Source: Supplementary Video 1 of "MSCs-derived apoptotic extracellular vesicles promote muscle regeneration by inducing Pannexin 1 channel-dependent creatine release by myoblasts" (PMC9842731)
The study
The authors work on muscle injury in mice and on cultured C2C12 mouse myoblasts. They study apoptosis, apoptotic extracellular vesicles (ApoEVs) and the Pannexin 1 membrane channel in relation to myoblast fusion.

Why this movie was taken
It follows living C2C12 myoblasts in culture after the switch from growth medium to fusion medium (DMEM with ITS and 0.1% FBS) at 70-80% confluency. No other treatment is mentioned for this movie. The medium contains 1 µmol/L TO-PRO-3, a dye the authors use to label ApoEVs through activated Pannexin 1 channels. Red is taken to be TO-PRO-3; the grey image appears to be transmitted light, but the paper does not specify its type. Single panel, imaged on an Operetta CLS at 37 °C and 5% CO2, one image every 15 min; the printed clock runs from 00:00:00 to 72:00:00 (hours first). No scale bar is visible in the first and last frames.

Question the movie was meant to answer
What happens to the myoblasts and to the TO-PRO-3 signal during culture in fusion medium, when and where?

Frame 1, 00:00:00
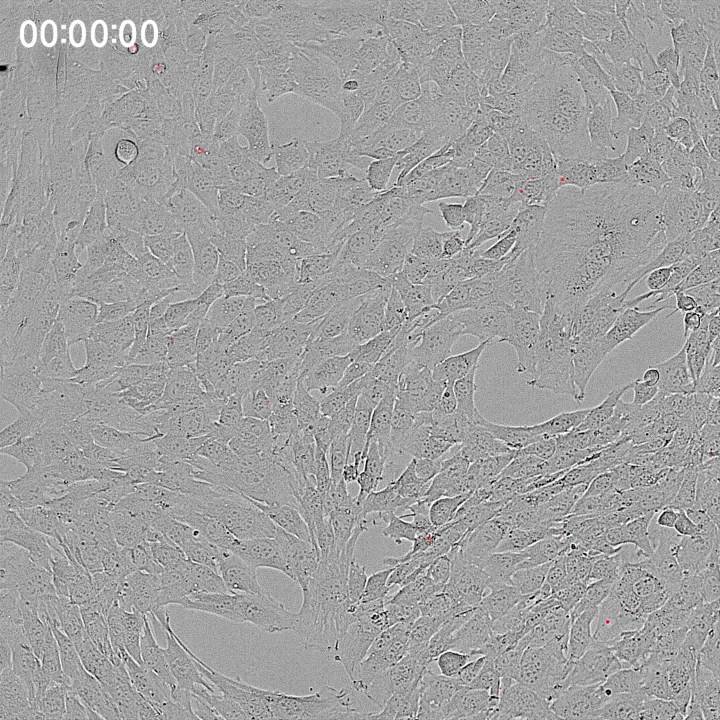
C2C12 cells are mouse myoblasts, descended from muscle satellite cells, that divide while growth factors are plentiful. When serum is withdrawn they normally leave the cell cycle, switch on the myogenin programme, elongate, align, and fuse through Myomaker and Myomerger into multinucleated myotubes. A fraction die by apoptosis along the way. In dying cells, caspases cleave the C-terminal tail of Pannexin 1 and lock the channel open, letting in TO-PRO-3, which lights up on binding nucleic acid. The dye therefore reports apoptotic cells and the vesicles they shed, but it also enters any cell or debris with a ruptured membrane. The experiment asks how this death signal relates in time and place to fusion.

At the start, the myoblasts form a nearly closed sheet that is still overwhelmingly undifferentiated: most are flat, polygonal to short-spindle cells with single nuclei, and only some neighbourhoods share a common orientation. One very broad cell beside a large gap seems to hold several clustered nuclei, possibly an early fusion product. A few cells are rounded but dye-negative, so they are probably dividing or loosely attached rather than permeable. TO-PRO-3 marks only scattered specks much smaller than a cell, probably vesicles or debris from earlier deaths, so baseline death is low.

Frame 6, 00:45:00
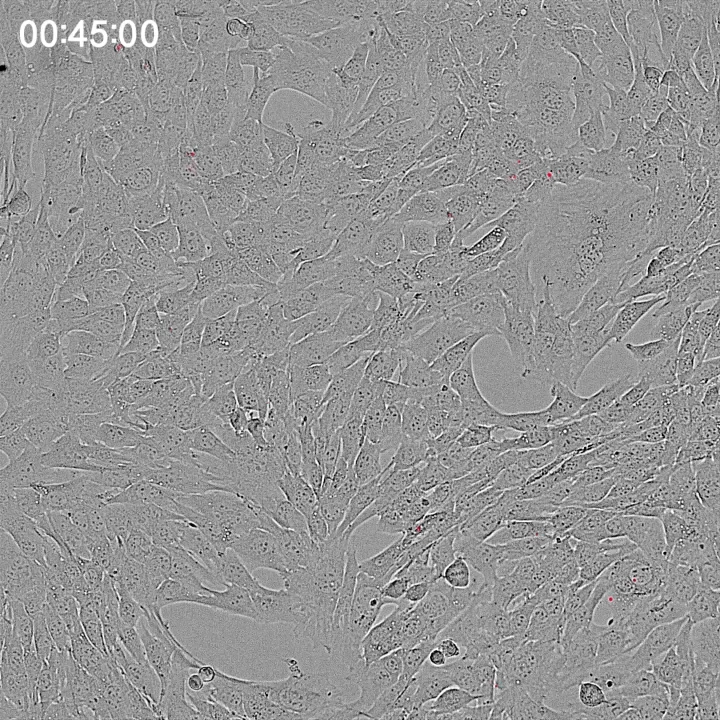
The myoblasts are still proliferating, so the sheet has not yet answered the loss of serum by leaving the cell cycle. In the lower part of the field, a round cell at the edge of the large gap and another nearby each give way to a pair of small round cells within about 15 minutes, as expected for mitosis. Another cell has just rounded up and shows a dark band across its middle, probably a metaphase plate. This strengthens the reading of rounded, dye-negative cells as mitotic. Cells already past the restriction point can finish dividing without growth factors, which probably explains these divisions.

Cells also migrate into free space: those bordering the upper gap have met across it, splitting it in two. The broad cell keeps its clustered nuclei, and no new fusion is evident. TO-PRO-3 remains confined to small specks, with no cell labelled throughout, so there is no sign yet of a wave of apoptosis.

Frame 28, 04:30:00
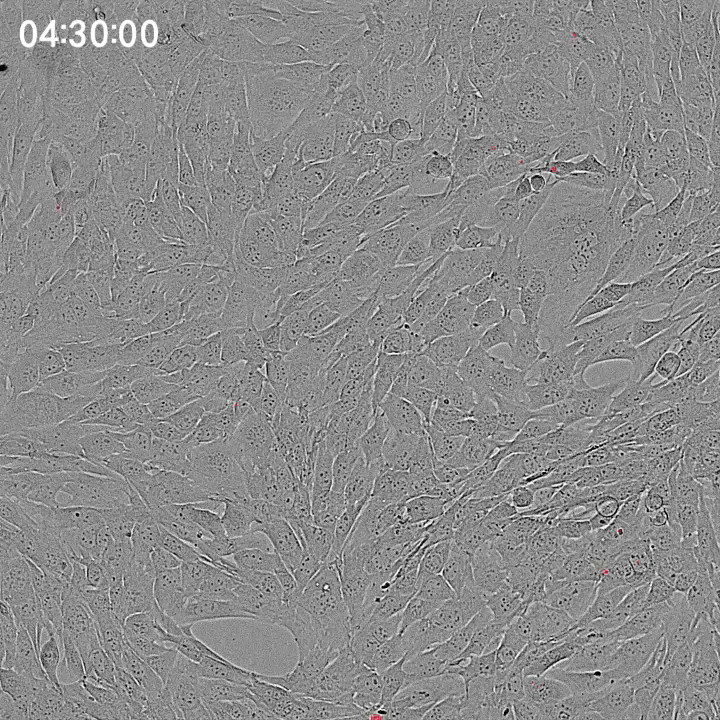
The myoblasts are still in a proliferative, migratory phase, packing the sheet more tightly before any visible fusion. Cells beside the central gap round up and give way to small pairs, and cells move into the space until its larger half is closed. The uppermost gap has also closed, and the lower one is clearly smaller. New rounded, dye-negative cells, several of them within the aligned band, suggest that divisions continue. Many cells have therefore probably not yet committed to cell-cycle exit, and the added cells and closer contact should favour later fusion. The broad cell still holds its clustered nuclei, and no new myotube is evident.

TO-PRO-3 remains sparse. Some specks persist near the same cells, suggesting debris that is attached or engulfed rather than new death. A small dark, dye-positive body among the aligned cells and a larger dye-positive patch at the field's lower edge are probably new apoptotic material, though membrane rupture would look similar. Both are isolated, not a wave.

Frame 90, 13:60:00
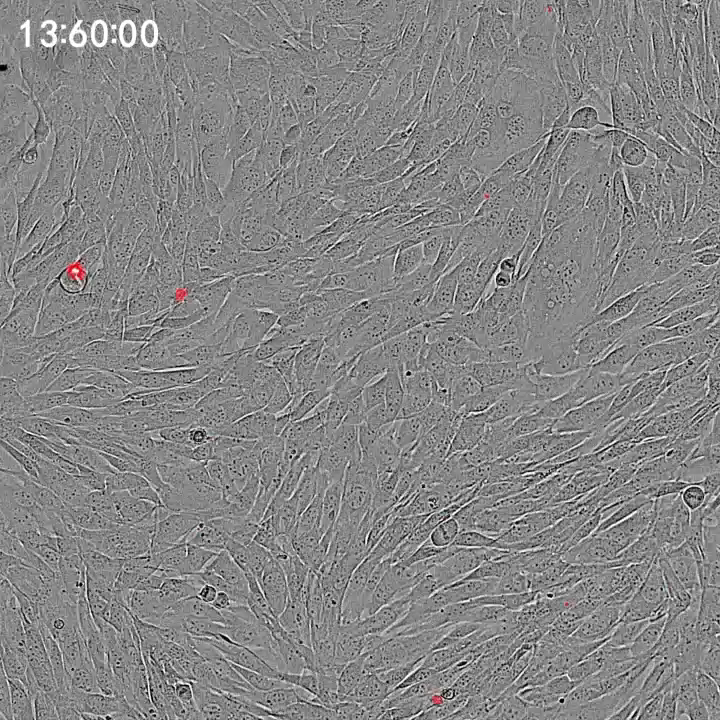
The myoblasts have filled the remaining space and are becoming longer and more aligned, an arrangement that gives them extended contact before fusion. The lower gap shrinks steadily and closes by about 11 hours, and polygonal cells give way to slender spindles in swirling parallel streams, with local alignment still rising through this interval. Crowding alone can align C2C12 cells, so this does not prove that differentiation has begun. Rounded cells and fresh pairs keep appearing, so cell-cycle exit is still incomplete. The broad cell keeps its clustered nuclei and now also holds a few clear round inclusions, probably vacuoles; no new myotube is clear.

Death is now more visible but still local. Two TO-PRO-3-positive clusters, larger than the earlier specks, appear on the left side within about half an hour: neither is there at 08:90, and both are by 09:15. No rounded or blebbing cell occupies either site in the images just before, so they more likely settled from the medium as remnants of cells that died elsewhere than arose where they lie. One stays nearly in place while the other shifts and ends beside a rounded cell. A shrunken, granular cell nearby remains largely unlabelled and may be starting to die. Most neighbours remain dye-free.

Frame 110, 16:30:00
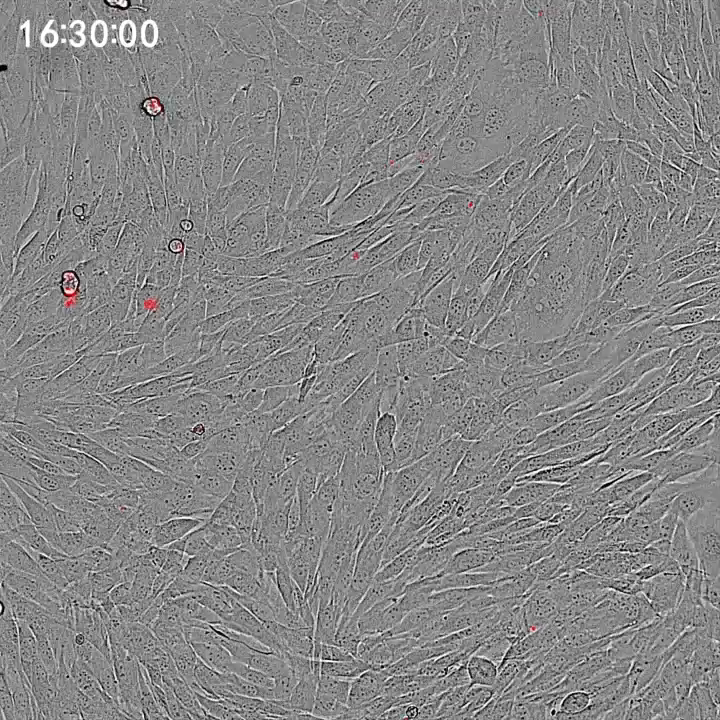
Apoptosis is now playing out in individual myoblasts, mainly in the left part of the sheet, where the dye-positive clusters had gathered. The rounded cell beside one cluster blebs, sheds small vesicles and condenses into a compact body that gradually takes up TO-PRO-3. Farther up, a second blebbing body appears almost dye-free and is labelled inside by the end. A small round body near the other cluster also becomes faintly positive, as does the shrunken granular cell, supporting the earlier suspicion that it was dying. This order, blebbing before labelling, fits caspases driving contraction and then opening Pannexin 1, although late membrane leakage could also admit dye.

Rounded, dye-negative cells are therefore not all mitotic, as earlier notes favoured: some are in early apoptosis. Others probably still divide. Neighbouring spindles remain intact, aligned and unlabelled, the broad multinucleated cell persists, and no new fusion is clear. Death thus remains local and precedes obvious myotube formation here.

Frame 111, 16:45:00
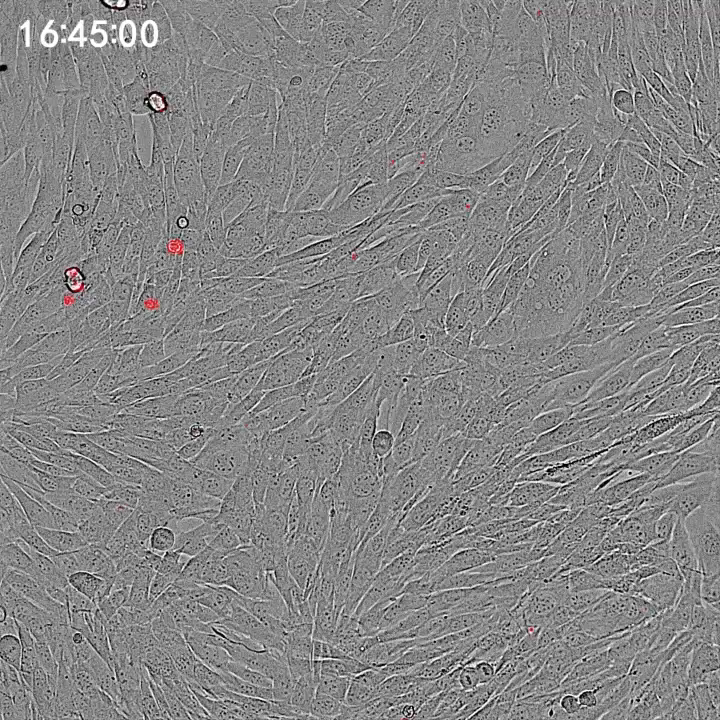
One dying myoblast remnant crosses from faint to strong TO-PRO-3 labelling within 15 minutes. The small round body in the left part of the sheet, which had a crisp outline and only a trace of dye, becomes a bright, softer-edged cluster in nearly the same place. It now resembles the two older clusters nearby. Caspase-opened Pannexin 1 could admit dye this fast, but the lost outline makes membrane rupture or collapse into vesicles at least as likely. A smaller neighbouring body stays mostly unlabelled, and the shrunken granular cell has lost most of its faint signal, so my earlier reading of it as dye-positive is less secure.

Death is also starting away from the left. In the aligned band on the right, one long attached spindle darkens and turns granular along its whole length, from its nuclear region out to both tips, all without dye. Its neighbours do not change, so this is probably the onset of apoptotic blebbing in a single, fully spread and aligned myoblast.

Proliferation continues alongside death: two rounded or oval cells near the lower edge become pairs, probably through mitosis, while several others newly round up without dye, one from an elongated shape. The fate of those cells is open. No new fusion is evident.

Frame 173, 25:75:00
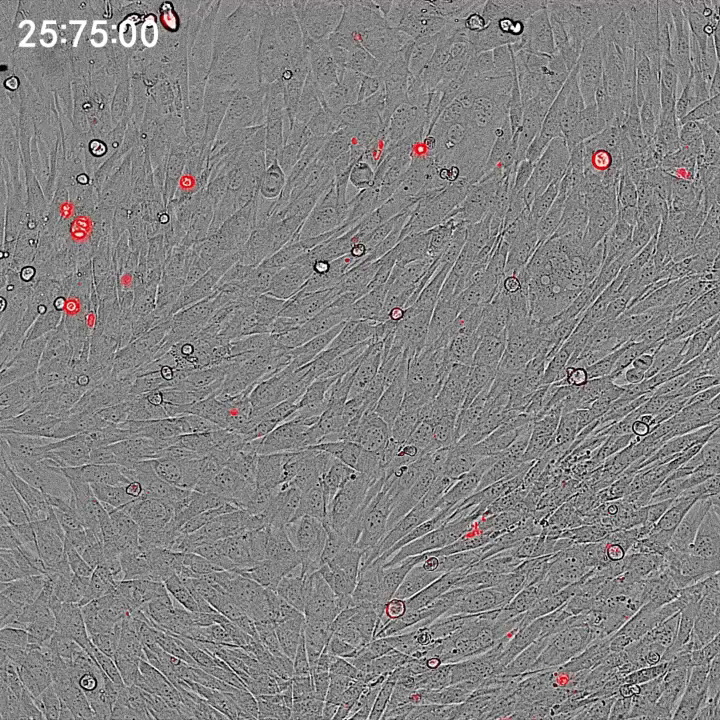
Apoptosis has spread from a few cells on the left to scattered myoblasts across most of the sheet. In other C2C12 cultures, death is already measurable one day after serum withdrawal (PMC7206035). The elongated spindle on the right that had turned granular gives the clearest sequence: vesicles cover it, it withdraws its long processes, and it is a round body with dye at its core by 17:15, little more than half an hour to an hour after blebbing began. A myoblast can therefore leave the aligned band and die quickly. Near the right edge of the upper sheet, another cell blebs with little dye, then rounds into a compact, TO-PRO-3-ringed body within a few hours.

The large dying cell on the left shows two steps: faint internal dye behind a crisp outline, then strong labelling as that outline fades, after which it stays bright for hours. This fits early Pannexin 1 entry followed by membrane failure, though the dye cannot separate them. Below it, one of two adjoining round bodies becomes bright while its neighbour stays unlabelled, so dye probably undercounts dying cells and fragments.

Two large, rounded, unlabelled cells in the upper centre may be dividing. Neighbouring spindles remain aligned, and no new myotube is clear.

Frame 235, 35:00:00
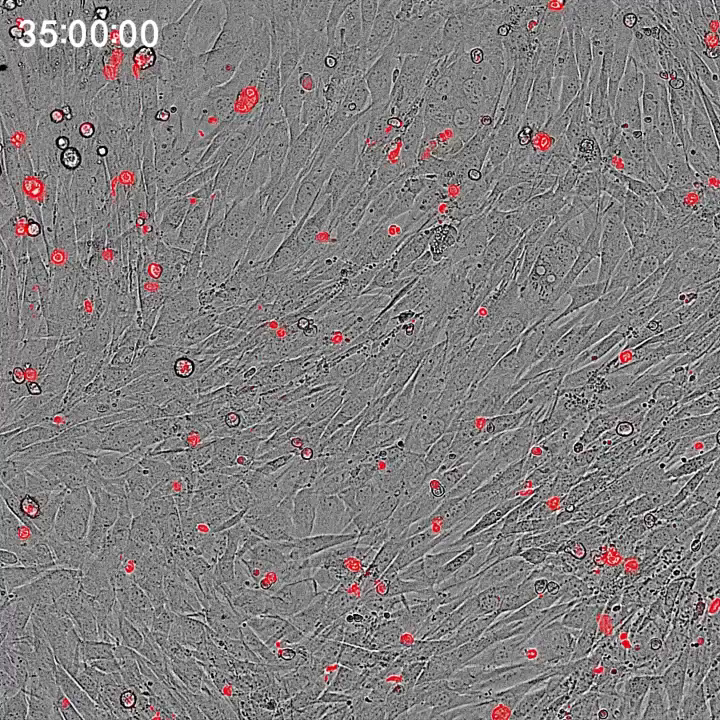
Apoptosis is now widespread: TO-PRO-3-positive bodies multiply about fourfold and reach every part of the sheet. The lower right fills first, by about 29 hours, and the lower left and middle right mostly after that. With growth-factor survival signals low, more myoblasts probably cross the caspase threshold. The count also reflects slow clearance, since the large bright remnant on the left persists throughout, so it overstates the rate of new death.

One cell right of that cluster repeats the earlier sequence: it is covered in blebs, almost dye-free, by about 27:90, rounds up with only a trace inside, loads dye behind a crisp outline for several hours, and is bright with its outline lost by 35:00. The two large rounded cells noted in the upper centre are no longer rounded by 26:00, within about half an hour, and leave no labelled remnant at their sites, which favours division; the blebbing cell appears nearby later and seems to be a separate one. A blebbed, vesicle-packed body in the upper centre is still largely unlabelled.

Survivors remain elongated and aligned, with many labelled bodies lying among them. That contact could expose them to ApoEVs, but no uptake or clear new myotube is visible.

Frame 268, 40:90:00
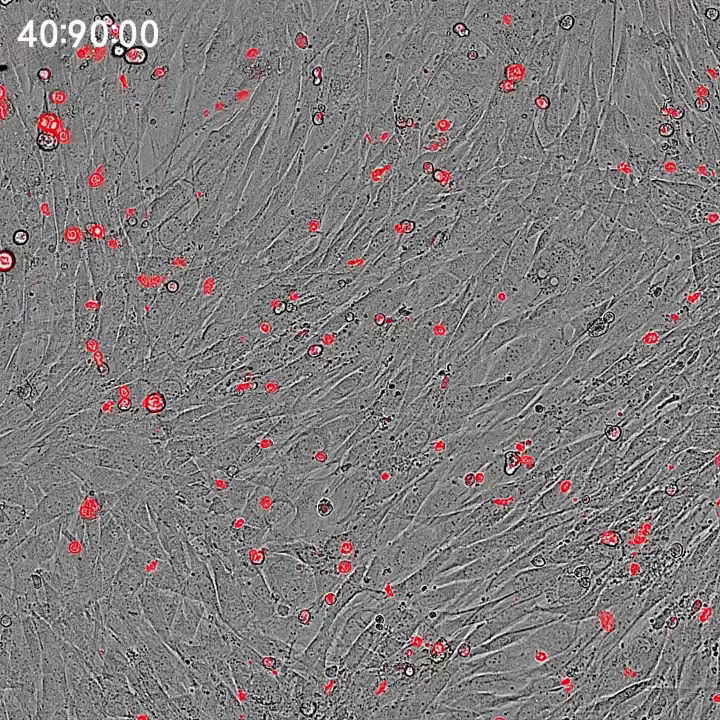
Apoptosis remains widespread, but this interval is more about the ageing and spreading of remnants than a further surge. TO-PRO-3-positive bodies are only modestly more numerous, probably because ongoing death is partly offset by dispersal or clearance. A rounded cell low on the left, dye-marked behind a crisp outline, becomes a bright cluster with that outline lost between about 37:45 and 38:90. The large round body left of centre loads with dye more slowly, over hours, and keeps its outline, so entry and collapse need not coincide.

Toward the upper left, the body that had just lost its outline breaks up along the aligned cells: within about an hour and a half it has become two labelled pieces on either side of a granular patch, and that patch then loses most of its dye while the pieces remain. Neighbours may be shearing it, or engulfing fragments. Moving myoblasts probably carry attached bodies too: the long-lived bright remnant travels up to a large granular body, which stays unlabelled throughout, so being rounded and detached does not by itself admit dye.

Survivors stay aligned; no fusion event is clear.

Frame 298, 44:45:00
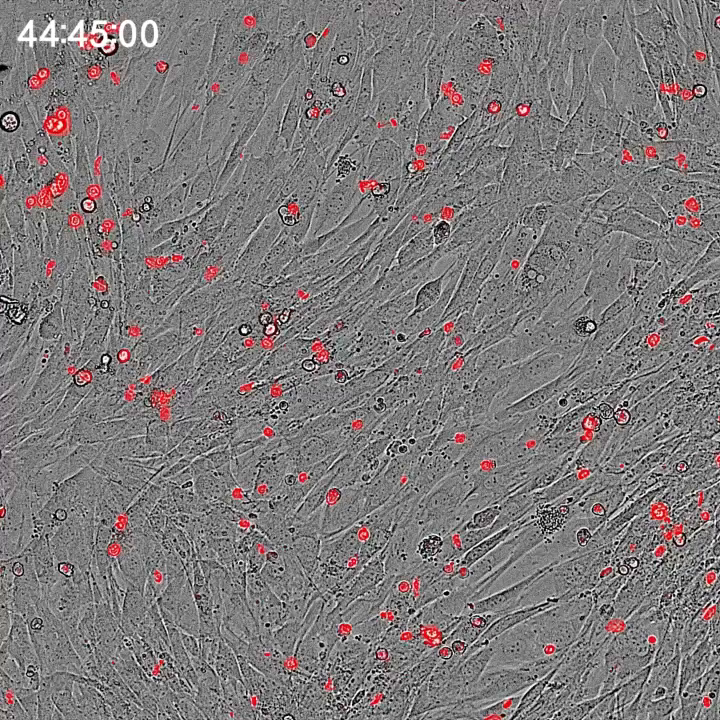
Apoptosis continues asynchronously, with older dying myoblasts breaking down while others begin to bleb, and total labelled area grows by about a quarter, so labelling is outpacing clearance. Two large bodies on the left, one near the field's edge and the other left of centre, hold TO-PRO-3 behind crisp outlines for at least three hours, then both collapse into irregular bright clusters between 44:00 and 44:45. My earlier remark that the second kept its outline therefore described a stage rather than an endpoint. Slow dye loading followed by abrupt collapse fits early Pannexin 1 entry and later membrane failure, but a slow leak could also load the cells.

Above centre, a cell surrounded by a rosette of vesicles, with dye at its core by 43:60, pulls into a more compact labelled body by 44:00. Similar vesicle-packed cells at the left edge and lower right are still largely unlabelled, so blebbing again seems to precede strong labelling. The large granular body beside the long-lived remnant moves away, still dye-free, so their contact was temporary.

Survivors remain aligned among the debris, and no fusion is clear.

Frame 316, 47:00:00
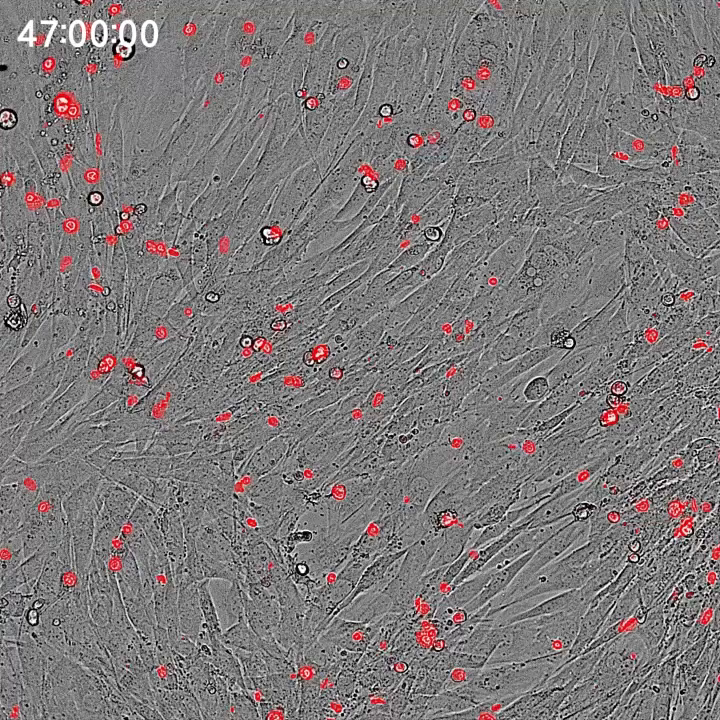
Apoptotic remnants are now being dispersed through the sheet while more myoblasts contract. The two recently collapsed bodies on the left diverge: the one near the edge spreads at once and parts into two strongly TO-PRO-3-positive pieces within about half an hour, whereas the other stays mostly one labelled mass that lengthens and slowly shrinks. Nearby, a granular cluster loosens and small, mostly dye-free vesicles spread between the aligned cells. Such vesicles may lack enough nucleic acid to bind dye or may still be sealed, so the label probably misses part of the vesicle output.

Of the vesicle-packed cells noted earlier, the lower-centre one carries strong label along one side by 47:00, though a labelled neighbour could have attached. The rosette at lower right becomes more compact with little dye, and the one at the left edge stays largely dark.

Below centre, a shrunken, unlabelled body appears beside a newly opened cell-free pocket, suggesting retraction. Another cell right of centre has newly rounded without dye; death and division both remain possible. Survivors stay aligned, with no clear fusion.

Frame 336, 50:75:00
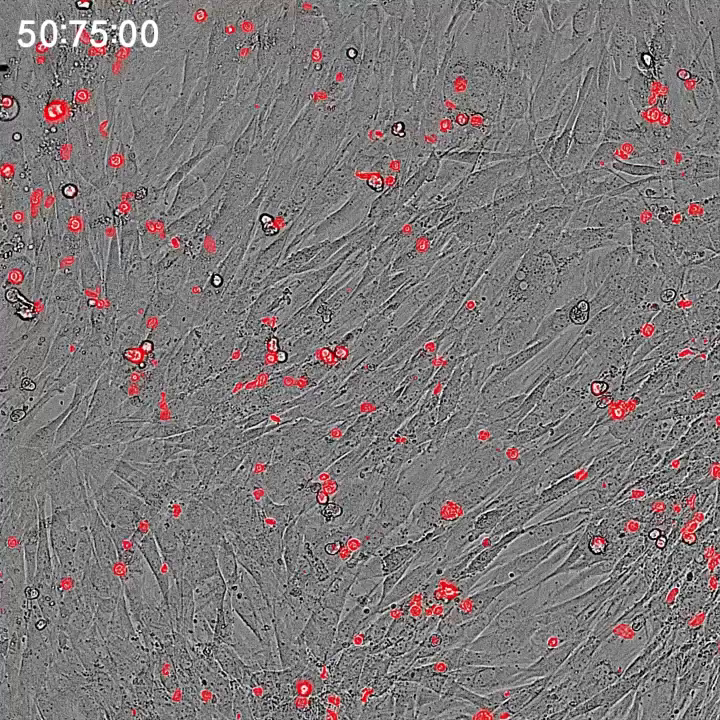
Apoptosis keeps advancing through cells that had already blebbed, while other myoblasts probably still divide after two days in fusion medium. The vesicle-packed cell below centre, labelled along one side at 47:00, stays compact for about two hours, then loses its outline and becomes a TO-PRO-3-positive cluster, so that label was probably its own. The lower-right rosette condenses and gains dye inside a crisp edge, the expected earlier step. The granular body right of centre compacts with almost no dye, and the left-edge one remains largely dark, so entry is not fixed in time after blebbing.

The round cell I left open right of centre is no longer round within 15 minutes and leaves no labelled remnant, which favours division. On the left, other dye-free cells round up near 50:45, two of them adjacent, then flatten within half an hour, also consistent with mitosis. Survivors largely fill the cell-free pocket below centre, probably by spreading and migration. No clear fusion is visible.

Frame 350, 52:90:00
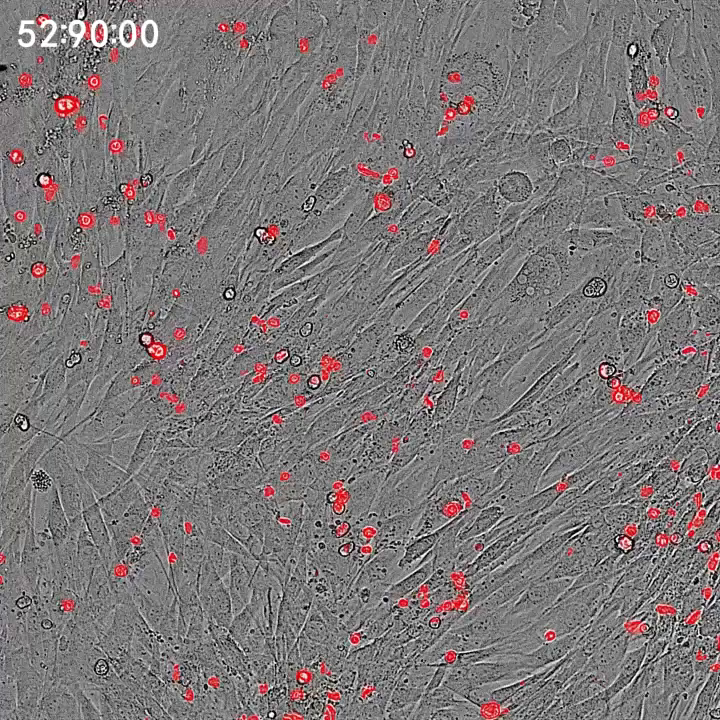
Apoptosis now reaches the collapse step in myoblasts that had waited hours after blebbing. The left-edge body that had stayed largely dark gains TO-PRO-3 and becomes a labelled cluster between about 50:90 and 51:45, so its lack of dye marked a long delay, not resistance. Just above centre, a dye-loaded body also loses its crisp outline by 51:45, while a small paired body nearby gains internal dye but keeps its edge. The loaded lower-right rosette remains crisp, and the granular body right of centre is still almost dye-free. Variable waiting followed by quick collapse fits late membrane failure, though Pannexin 1 opening could trigger the first entry.

Other cells are just entering the process: dark, vesicle-packed bodies appear at lower left, within about 15 minutes, and near the centre, both unlabelled. Two large rounded, dye-free cells appear in the upper right by 52:90; mitosis is likely, early death possible.

A labelled body overlies a broad, granular upper cell, but engulfment cannot be distinguished from attachment. Survivors stay aligned, without clear fusion.

